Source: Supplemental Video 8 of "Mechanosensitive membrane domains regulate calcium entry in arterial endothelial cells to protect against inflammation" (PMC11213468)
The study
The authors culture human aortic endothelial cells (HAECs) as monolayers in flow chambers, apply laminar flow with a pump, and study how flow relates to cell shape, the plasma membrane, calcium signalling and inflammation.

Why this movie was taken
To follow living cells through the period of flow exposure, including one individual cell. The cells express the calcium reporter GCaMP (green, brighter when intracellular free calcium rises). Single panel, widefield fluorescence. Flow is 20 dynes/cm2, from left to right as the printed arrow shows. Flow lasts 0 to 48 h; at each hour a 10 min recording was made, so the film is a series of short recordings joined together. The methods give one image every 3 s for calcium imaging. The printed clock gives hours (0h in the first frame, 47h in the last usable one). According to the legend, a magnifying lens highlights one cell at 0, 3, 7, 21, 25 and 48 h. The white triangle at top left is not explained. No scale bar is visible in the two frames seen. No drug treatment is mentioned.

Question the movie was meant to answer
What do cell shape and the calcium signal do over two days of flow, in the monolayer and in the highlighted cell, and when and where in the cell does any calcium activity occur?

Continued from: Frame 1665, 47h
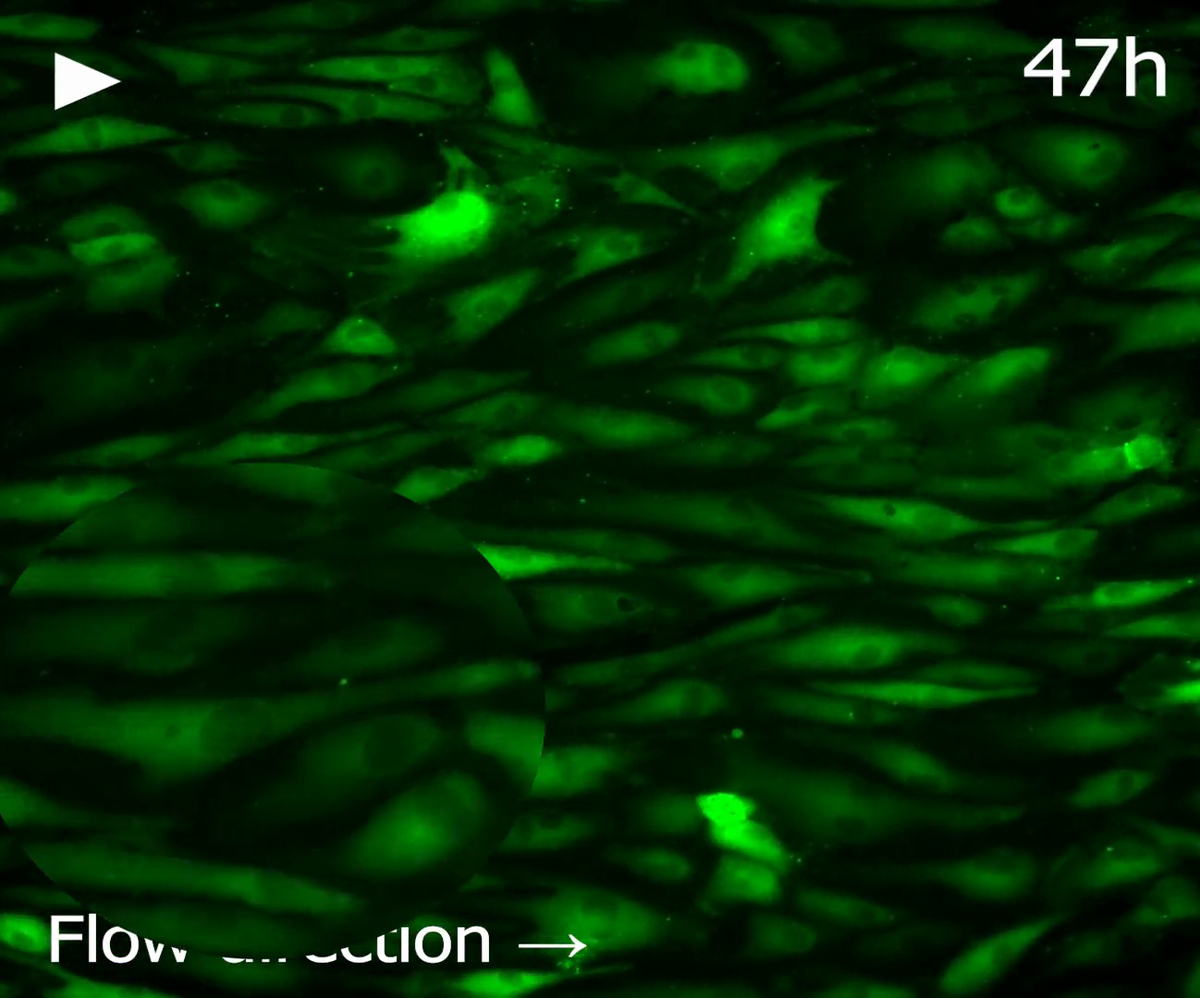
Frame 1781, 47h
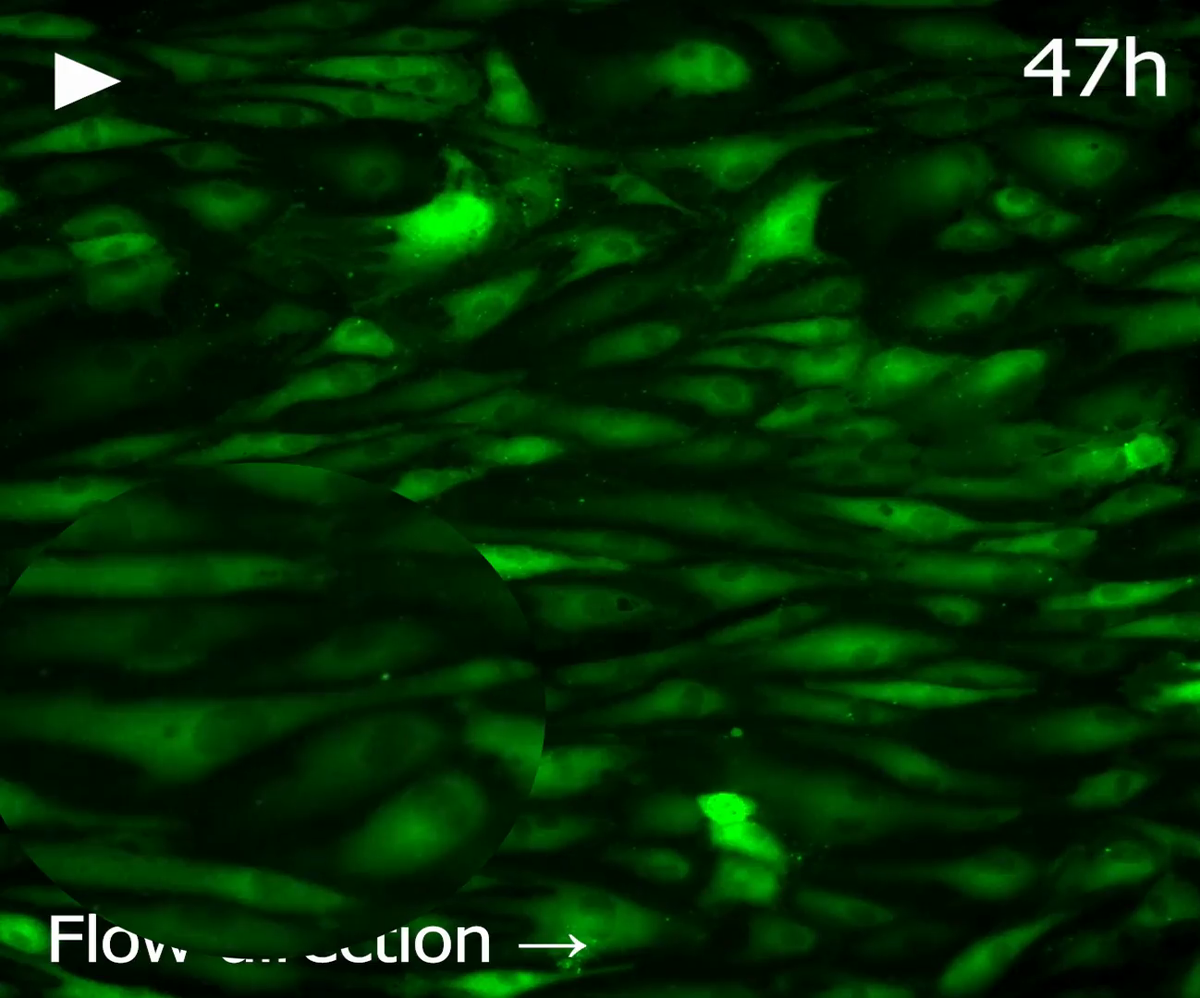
The highlighted cell, if this is the same one, is flow-aligned and active only at its downstream end. What appears to be its tail tip brightens by about a quarter three times in this 10 min recording, each time for one or two samples, while GCaMP in the body and mid-tail stays level. These small rises resemble those of the tail tip at 21 h and differ from the 3 h surge, which filled the broad upstream half. The calcium presumably enters or is released at the rear and is cleared before it reaches the nucleus.

Other aligned cells do the same. A thin spindle beside it doubles in brightness at its downstream end for one sample, and two more slivers at or beside cell ends light up singly. These events are frequent but small, and none becomes a wave.

The highlighted cell's nucleus lies just downstream of the brightest cytoplasm, at the base of the tail, as at 21 h, so front-rear polarity was probably kept or rebuilt after the tail retraction at 25 h. A bright speck beside the tail creeps downstream over minutes; it may be an attached fragment or vesicle.

The monolayer holds its alignment while edges stay active: the large bright cell spreads a faint fan upstream, and a saturated mid-field cell's upper lobe rounds slightly.

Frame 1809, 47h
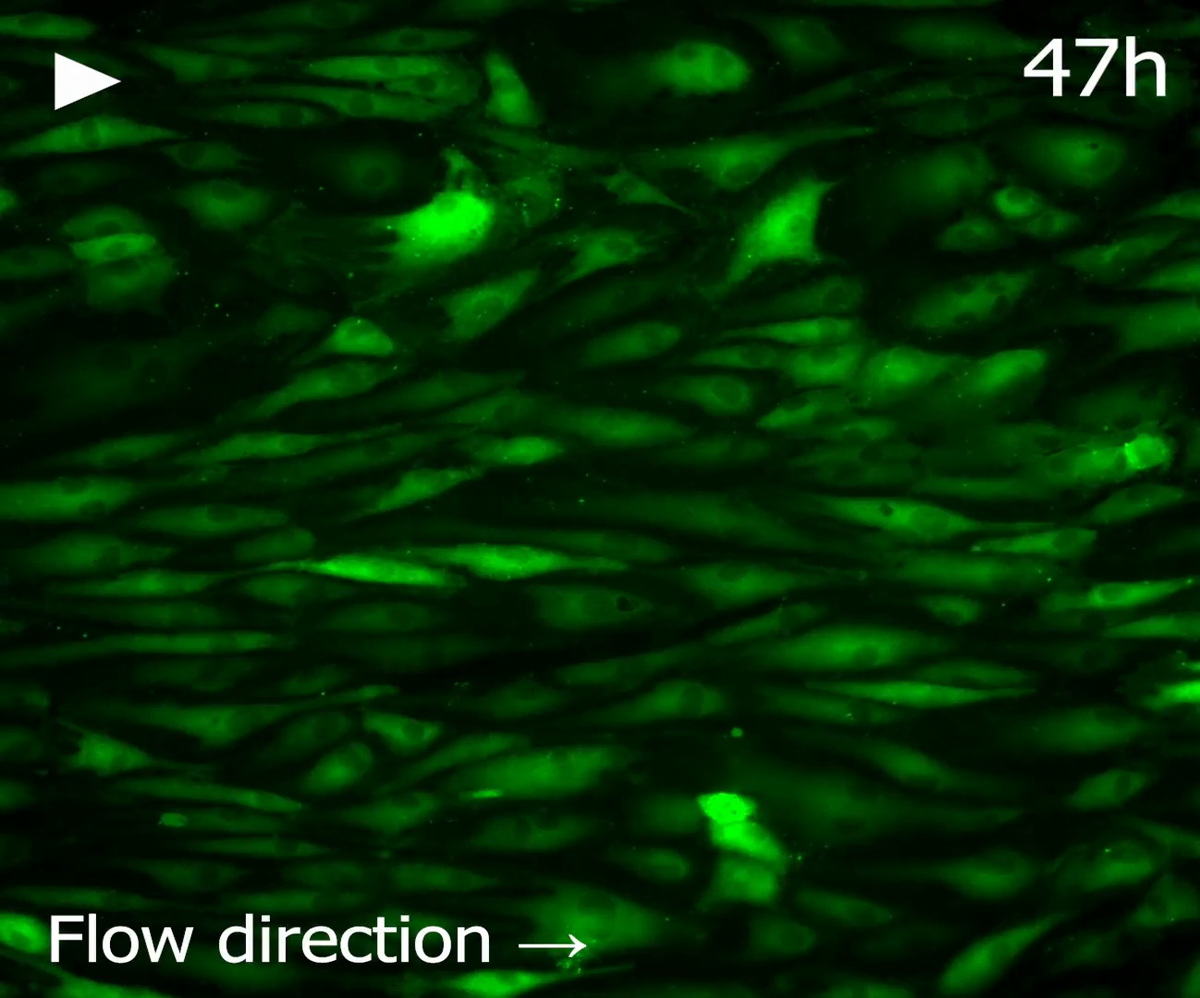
By 47 h, calcium activity is confined to small domains at cell ends and edges while the monolayer as a whole stays quiet. One aligned spindle, upstream of and beside the brightest pair of tandem cells, brightens only at its downstream end. Its body and nuclear region do not follow, and the end is back to baseline by the next sampled image. With no shape change, this fits a local calcium rise that pumps and buffers clear before it spreads.

A fainter patch later appears and fades along the flank of the bright spindle, and a sharp sliver then lights up nearer the lower monolayer, at or beside a cell end. Its owner is unclear, and its decay is not shown. In other work, shear-evoked calcium can start at caveolae-rich cell edges (PMC6297820), but the channel here is unseen.

The highlighted cell keeps its spindle shape, and its tail tip stays level in these last samples, between its small events earlier in the recording.

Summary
Human aortic endothelial cells respond to flow on two timescales: seconds for calcium, hours to days for shape. At 0 h the monolayer is rounded, polygonal or short-spindled, with mixed orientations. Cells divide and remodel their edges while alignment begins slowly, speeds up between 11 and 21 h and is still rising at 47 h, more in the middle than in the upper layer. As it speeds up, cells acquire broad upstream fronts and narrow rears, and most migrate against flow. Shape stays reversible cell by cell: the highlighted cell elongates by 7 h, shortens by 8 h, is a tailed spindle at 21 h, loses its tail by 25 h and is probably a long spindle again at 47 h. Calcium changes place as cells elongate. Through 12 h, the clear transients mostly fill a whole cell or much of it. From 21 h, brief rises appear at the ends of aligned cells, mostly the downstream end, while the body stays level. In other work, shear acts through ATP release at caveolae and P2X4 channels (PMC6297820); this movie shows none of these molecules.

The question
Largely answered. Elongation and alignment are clear when 0, 21, 29 and 47 h are compared. The highlighted cell surges at 3 h from its broad, upstream half, weakly reaching the other end, and clears within about a minute. It shows no event at 7 h. At 21 h its downstream tail tip flashes three times with a steady body, at 24 h the tail flares just before it is lost, the compact cell is quiet at 25 h, and at 47 h what appears to be its tail tip brightens three times slightly. Other aligned cells fire at their downstream ends from 25 h onward, some repeatedly. Whole-cell transients still occur late in compact or unaligned cells, and beside a suddenly opened gap. The limits are sparse sampling in the fast-played hours, uncertain identity of the highlighted cell between lenses, and owners that are unclear for some slivers. I did not measure a trend in event frequency, and GCaMP alone does not identify the channel.

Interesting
1. Calcium at the trailing rear. The downstream end that fires is also the rear of cells moving upstream, and one tail flares just before it disappears. Local calcium may help release adhesions and contract the rear. The location is clear and also dominates the largest events in another of the study's recordings of aligned cells; the link to retraction is a guess. Image calcium with focal adhesions or myosin, and block entry locally.

2. Reversal of movement. Most cells drift downstream in the first hours, then from about 8 to 9 h move upstream, fastest near 15 to 17 h, while some barely move. I am fairly sure of the later migration, since displacements differ widely between neighbours and a second recording shows it too, but less sure of the early drift. In other work, endothelial cells polarize and migrate against shear (PMC4798962). Track labelled nuclei against fixed marks, with and without flow.

3. When neighbours share a signal. At 3 h two adjacent cells fire together, and at 44 h two cells flare as the cell between them vanishes, yet at 25 h a strongly firing neighbour leaves the highlighted cell unchanged. Released ATP, stretch or gap junctions could each explain this. These are single events, so confidence is low. Ablate single cells in the aligned layer and compare apyrase, gap-junction block and P2X4 knockdown.

